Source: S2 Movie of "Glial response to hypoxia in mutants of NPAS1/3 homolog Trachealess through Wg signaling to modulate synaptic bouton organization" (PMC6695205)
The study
The authors work with Drosophila larvae carrying two loss-of-function alleles of trachealess (trh1/trh2), a gene known for its role in forming the oxygen-delivering tracheal system. They examine the neuromuscular junctions of the body wall muscles, synaptic transmission and larval locomotion.

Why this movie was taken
It is part of the description of crawling behaviour. It shows one trh1/trh2 larva at the mid third-instar stage; a companion movie shows a w1118 (wild-type control) larva. According to the methods, larvae in the forward crawling assay were placed in a tunnel about 1 mm wide made in 2% black agar and filmed through a Leica S8 APO stereomicroscope. The caption says 'freely crawling'; the frames show a larva in a dark channel, which fits the tunnel assay. Single panel, ordinary light, no fluorescent marker. The movie lasts 7.3 s and plays at real speed (1x). Many of the 220 frames are duplicates (about 93 distinct). No clock or scale bar is printed.

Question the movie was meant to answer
How do the front and rear parts of the body move during forward crawling strides in a trh1/trh2 larva?

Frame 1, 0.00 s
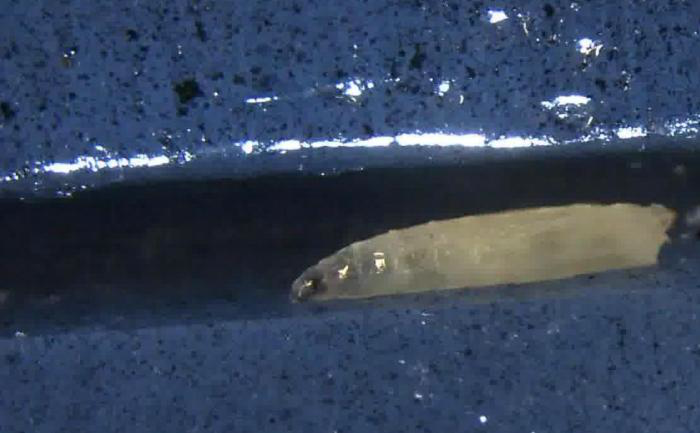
A Drosophila larva lies in an agar channel that restricts it to crawling along its length. Its tapered head, with the dark mouthparts at the tip, points down the open channel, and its blunt tail trails. The front segments are more translucent, while the trunk is opaque, probably because fat body and gut fill it.

From other work, the larva is a fluid-filled tube whose segmental muscles shorten against internal pressure. Circuits in the ventral nerve cord drive motor neurons, which release glutamate at neuromuscular junctions. A forward stride has two phases: a piston phase, in which head and tail move forward together, and a wave phase, in which contraction travels from tail to head (PMC9199175). The time between the mouthparts unhooking and the next tail contraction is the part larvae adjust most to change speed (PMC10409504). Trachealess encodes a bHLH-PAS transcription factor needed to build the tracheal system, so its loss could affect crawling through oxygen supply, synaptic transmission or muscle; behaviour alone cannot separate these. The movie tests how head and tail movements are coordinated in the mutant.

At present the trunk is broad and the tail end looks squared and slightly notched, possibly because the rear segments are shortened. A single frame cannot distinguish a stride's start from a pause, so the first displacement of either end will be informative.

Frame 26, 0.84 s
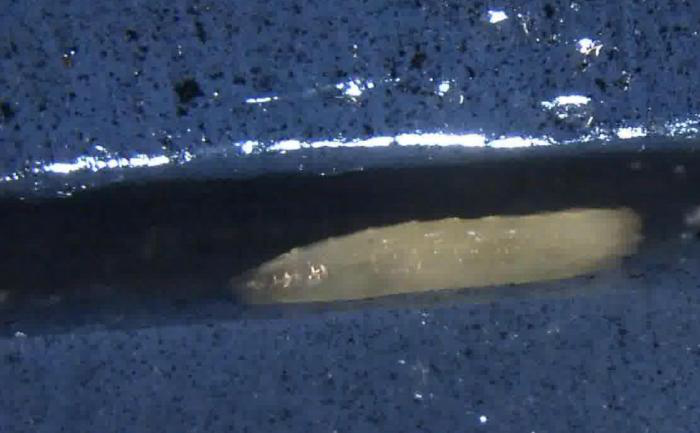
The larva holds both ends in place for about 0.4 s, then carries them forward almost together. While the ends are still, cuticle folds along its back become prominent first over the rear trunk and then further forward. This suggests segmental contraction already travelling toward the head, though folding only indirectly reports muscle shortening. By 0.57 s both ends have begun to move, and the front segments look blunter and paler, probably as internal contents press into them; motion blur also hides the mouthparts. The head then extends into a taper and gains about twice as much ground as the tail, so the body ends slightly longer.

In wild-type larvae, head and tail are known to move forward together in a piston phase, alternating with the body-wall wave (PMC9199175). The near-joint start here fits that phase. The mutant's motor circuits can therefore still coordinate the two ends; one stride cannot show whether timing or speed is abnormal. The camera caught a new posture only about every quarter second, so shorter lags between the ends would be missed.

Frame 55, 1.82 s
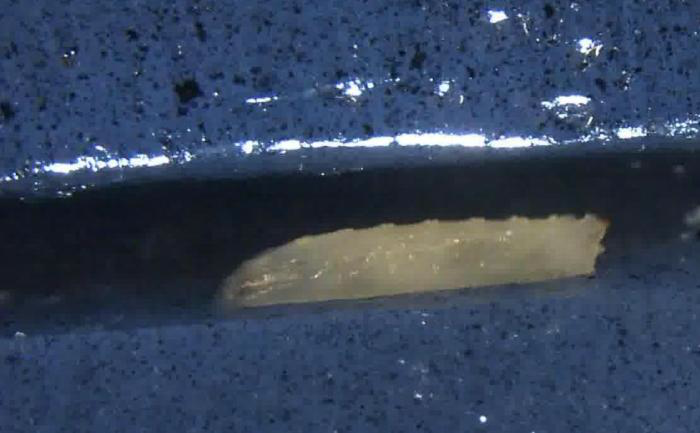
The larva pulls its tail forward against a nearly still head, then sends a new contraction wave toward the head. The tail is still moving at 0.84 s, and by 1.08 s it has come forward several times further than the head, so the body shortens and the rear end regains its squared, notched shape. The mouthparts, sharply visible again, barely advance, which suggests the head has settled and may be anchored while the rear catches up. The two ends set off nearly together, but the head stops first.

Both ends then hold for about half a second while back folds deepen over the rear trunk and spread forward, again consistent with a headward contraction wave. Because the wave starts from the newly planted rear, the tail pull is best read as opening this stride. By 1.82 s the front is blunt and opaque and the head edges forward, while the tail has hardly moved. Trunk contents are probably being pressed into the front segments, as at 0.57 s. That repeat implies a cycle of roughly 1.25 s, give or take a quarter second, so the mutant's motor circuits generate successive waves.

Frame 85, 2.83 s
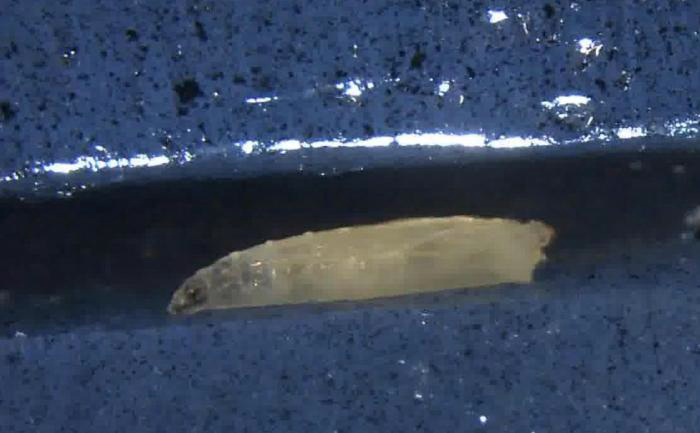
The larva extends its head while its tail stays almost planted, and only then pulls the tail in, so its two ends are clearly out of step. Between 1.82 and 2.32 s the head extends by about 12% of body length while the tail creeps by 1-2%, so the body lengthens by nearly a tenth. The tail then moves quickly, mostly between 2.32 and 2.83 s, while the mouthparts, sharp again by 2.56 s, hardly shift, probably because they are anchored. Both ends gain about the same ground and body length is restored.

The clear front segments reappear as the head extends, suggesting that the trunk contents are no longer pressed into them. As the tail is drawn in, folds smooth over a fuller rear trunk, consistent with rear muscles pushing fluid and gut forward.

The near-joint start of the first stride is not repeated here: the tail follows the head by about half a second. This lag is not evidence of weak rear drive or altered motor timing, because the companion wild-type larva also extends its head first and pulls its tail in about half a second later.

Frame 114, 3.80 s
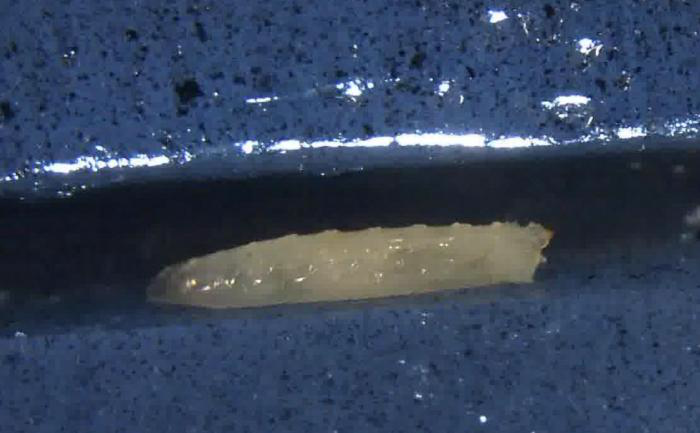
The larva sends a contraction wave toward the head while its tail stays planted, and only as the wave arrives does the head advance. Back folds sharpen over the rear trunk by 3.06 s, reach mid-body by 3.30 s and the front by 3.56 s. Ahead of them the back is smooth and swollen, probably stretched by fluid and organs pushed forward. At 3.56 s the head is blunt and opaque, its mouthparts hidden, and by 3.80 s it has moved forward and begun to taper, lengthening the body by about 5%.

The wave again follows the tail pull, which supports reading that pull as the opening of the stride rather than a late finish to the previous one. Folds also persist behind the wave front, so they do not mark active contraction alone.

The blunt-head phase returns after about 1.75 s, compared with 1.25 s before. With a quarter second between postures, this is a modest difference, so the mutant's rhythm probably varies from stride to stride.

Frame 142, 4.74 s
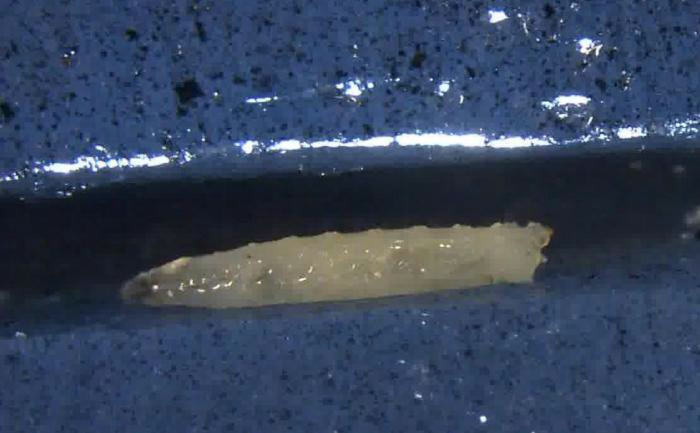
The larva stretches its head forward over a motionless trunk and a planted tail. From 3.80 to 4.54 s the tip advances by about 7% of body length, fastest just after 4.04 s, and then barely creeps. The skin directly behind the head shifts by under 1% at 4.04 s, while the anterior trunk further back keeps its place throughout, so the lengthening is confined to the head segments. The wave has therefore probably finished crossing the trunk before this interval begins. As the head narrows and clears, the dark mouthparts reappear; probably longitudinal muscles there relax while internal pressure pushes the head out, ready for the mouth hooks to grip.

Counted from 3.56 s, this spreads over about 1 s an extension that took 0.5-0.75 s in the previous stride. The tail has now been still for about 1.9 s, against roughly 1.25 s before its last pull began, and no new tail pull has begun. Slower head drive or a behavioural pause could both explain this; neither can be tied to trachealess loss here.

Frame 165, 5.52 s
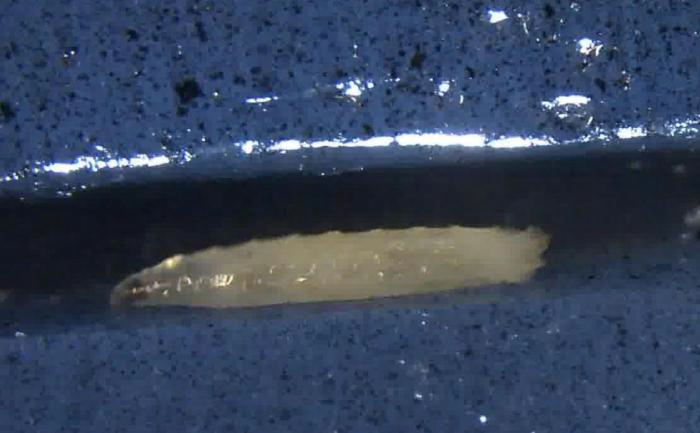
The larva finishes a slow head extension, then starts to release its rear end from a long hold. Between 4.74 and 5.05 s the tail stays planted while the head creeps forward by only 1-2% of body length, and the mouthparts show more clearly through the lengthened front segments. At 5.28 s the tail first shifts slightly forward; the notched rear end and back folds soften, partly through motion blur. The head barely advances meanwhile, so it is probably anchored.

At the same moment, fine, closely spaced transverse wrinkles appear in the skin of the anterior trunk. The trunk is probably being pushed toward a nearly fixed head, buckling the cuticle lengthwise, although a changed surface angle could also reveal them.

Head extension again precedes tail movement, as in the previous stride, so the mutant keeps this order even when the tail has rested for about 2.4 s. The delay lies in starting the next tail pull; slow motor initiation or a simple pause could explain it.

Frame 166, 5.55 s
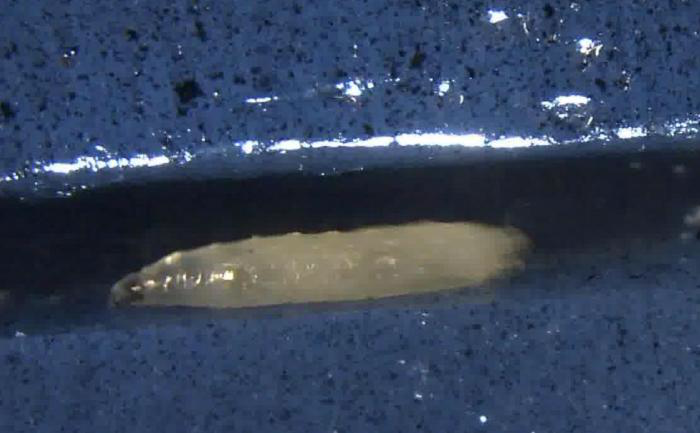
The larva now pulls its rear end forward while its head stays fixed, so the tail pull that began slightly at 5.28 s is fully under way. The previous posture was captured about a quarter second earlier, and in that time the tail gains at least 4% of body length and the mouthparts hardly move, so the body shortens by nearly that amount.

The shortening is confined to the rear: folds in the mid-body back keep their place, while those over the rear trunk smooth out and that region bulges, its squared end rounding despite some motion blur. Longitudinal muscles in the last segments are probably contracting, driving fluid and gut forward to stretch the skin ahead of them.

The rear segments move at about the rate seen early in the previous pull, so the long hold has not left them visibly slower. This argues against weak rear muscle drive and favours late initiation or a pause as the reason for the hold.

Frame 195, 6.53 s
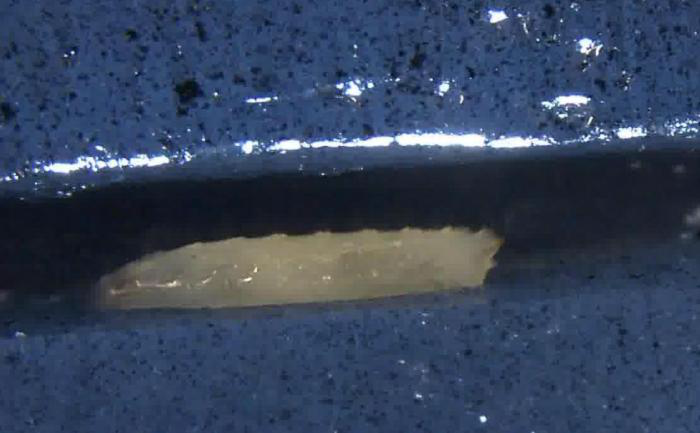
The larva finishes its tail pull, plants its rear and sends a new contraction wave toward the head. By 5.79 s the tail has gained roughly another 5-6% of body length and is notched again, while the mouthparts have not moved. The whole pull covers about 12% of body length. The tail then stays put. Back folds sharpen over the rear trunk by 6.02 s and reach mid-body by 6.29 s; by 6.53 s the head has turned blunt and opaque, hidden its mouthparts and advanced about 3%.

The anterior wrinkles flatten as the front fills, which supports my view that the rear push buckled slack cuticle; fluid and organs driven ahead of the wave probably now stretch it.

This confirms that the tail pull opens the stride. About 0.75 s separates tail arrival from head advance, against about 1 s last time, yet the blunt-head phase took about 3 s to return. The added delay therefore lay before the wave, in slow head extension and late initiation or a pause, rather than in its spread; sampling every quarter second limits this timing.

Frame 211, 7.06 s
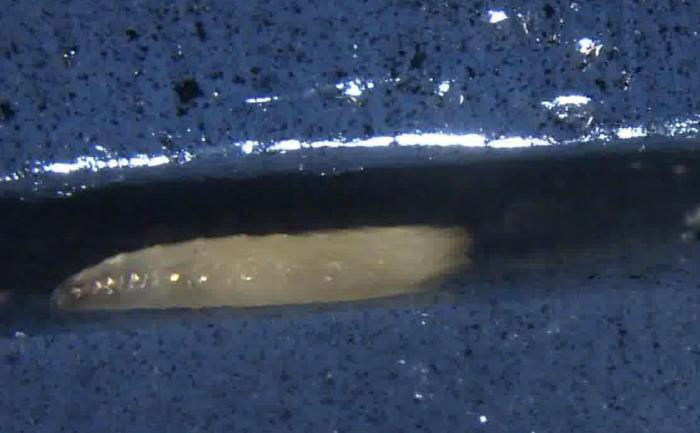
The larva completes its wave with a head extension and starts the next tail pull almost without a pause. Between 6.53 and 6.80 s the head gains about 7% of body length and the tail only 2%, so the body lengthens. By 7.03 s the tail has gained roughly 6% more and the head another 4%. Rear back folds smooth as the blurred tail moves. The skin of the anterior trunk keeps its place throughout, so only the head segments lengthen in front, while the rear push is taken up within the trunk.

The tail had been planted for only about 0.75-1 s, against 2.4 s before. The mutant can therefore start a tail pull promptly, which favours an intermittent pause over a fixed initiation defect. From other work, larvae vary crawling speed mainly through the interval between waves (PMC10409504), so some variation of this kind is ordinary. Head and tail movements overlap here, as in the first stride, whereas in the two strides between them the head had nearly stopped before the tail pull: coupling of the two ends varies between strides.

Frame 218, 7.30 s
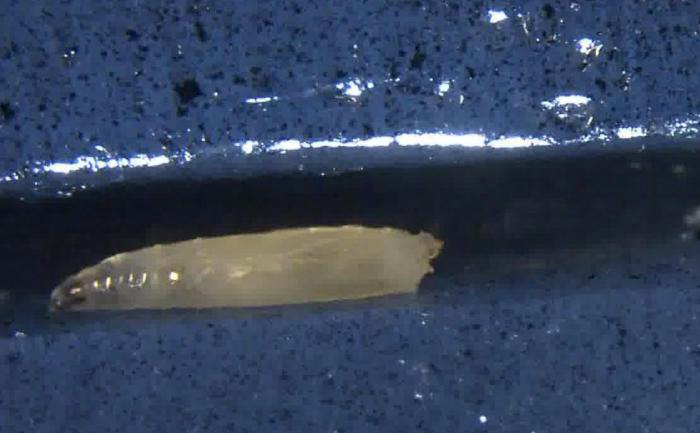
The larva completes its tail pull against a fixed head, shortening the body by about 6-7%. In about a quarter second the tail gains roughly 7% of body length while the mouthparts, now sharp again, barely move and the anterior skin keeps its place, so the mouth hooks are probably gripping. The rear back is smooth and full, consistent with rear muscles pushing fluid and gut forward. The notched tail shows small projections, perhaps the posterior spiracles, where the tracheal system opens; the frames cannot show whether it works. No new fold wave has begun.

The two ends overlapped only briefly, and again the head stopped first. The four tail pulls end about 1.75, 3.0 and 1.5 s apart, and cover about 16%, 15%, 12% and 16% of body length. The mutant thus keeps the stride sequence and much the same tail step, but varies its rhythm, mostly through one long pause. The companion wild-type larva also varies, with pulls about 2.0, 1.5 and 2.7 s apart, so these two animals alone do not mark the mutant's rhythm as abnormal.

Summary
The larva crawls by passing contraction waves through a fluid-filled body. Motor circuits activate body-wall muscles segment by segment, and internal pressure probably turns rear shortening into forward displacement of gut and fluid. A typical stride opens with a tail pull against a fixed head. A fold wave then travels headward over a planted tail, after which the head extends and its mouthparts settle, probably anchored.

The first stride begins with both ends moving nearly together (0.57-0.84 s), but the head stops first. Tail pulls end near 1.08, 2.83, 5.79 and 7.26 s and cover about 16%, 15%, 12% and 16% of body length. Fold waves reach the front near 0.57, 1.82, 3.56 and 6.53 s. After the third wave the head extends slowly and the tail stays planted for about 2.4 s; the next pull starts at 5.28 s and runs at a rate comparable to the others. Overall, the larva advances about 0.6 body lengths.

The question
The front and rear mostly alternate in this mutant. The head extends while the tail is planted or creeping (1.82-2.32 s, 3.56-5.05 s), then the tail advances while the head stays nearly still (2.32-2.83 s, 5.28-5.79 s, 7.03-7.26 s). Compare the stretched larva at 4.74 s with the shorter one at 7.30 s. Overlap is brief, at 0.57-0.84 s and 6.53-7.03 s.

The companion wild-type larva does much the same: its head extends first, its tail follows about half a second later, and the two overlap only briefly. Its tail steps are about 14-17% of body length, at intervals of about 2.0, 1.5 and 2.7 s, against 1.75, 3.0 and 1.5 s here. The alternation and the uneven rhythm are therefore not peculiar to the mutant, and this pair shows no clear fault in head-tail order. The near-joint piston phase described elsewhere (PMC9199175) appears only partly in either larva. Both movies hold a new posture only about every quarter second, so small differences in lag or speed cannot be seen. Whether trachealess loss changes crawling needs many larvae and faster imaging.

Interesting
1. The larva holds an extended posture from about 4.3 to 5.3 s before its next tail pull. This could be a gap in wave initiation, low oxygen or an ordinary pause. The hold is clear; its cause is not. The control also keeps its tail nearly planted for over 2 s, but it retracts and lifts its head meanwhile, as if searching, whereas the mutant's head only creeps forward. Calcium imaging of the ventral nerve cord during crawling, different oxygen levels and tissue-specific rescue could separate these.

2. Front segments turn blunt and opaque before the head extends, then clear again. Gut and fat body probably surge forward ahead of the body wall; I am moderately confident. A fluorescent gut marker imaged with muscle calcium would test whether coupling between viscera and body wall is altered.

3. Faint pale streaks run along the trunk at 2.83 and 7.30 s, and small projections at the tail may be spiracles. The streaks could be gas-filled tracheal trunks, fat body or surface glare; confidence is low. Bright-field imaging of the tracheae, compared with the control, would show how much gas-filled airway remains.

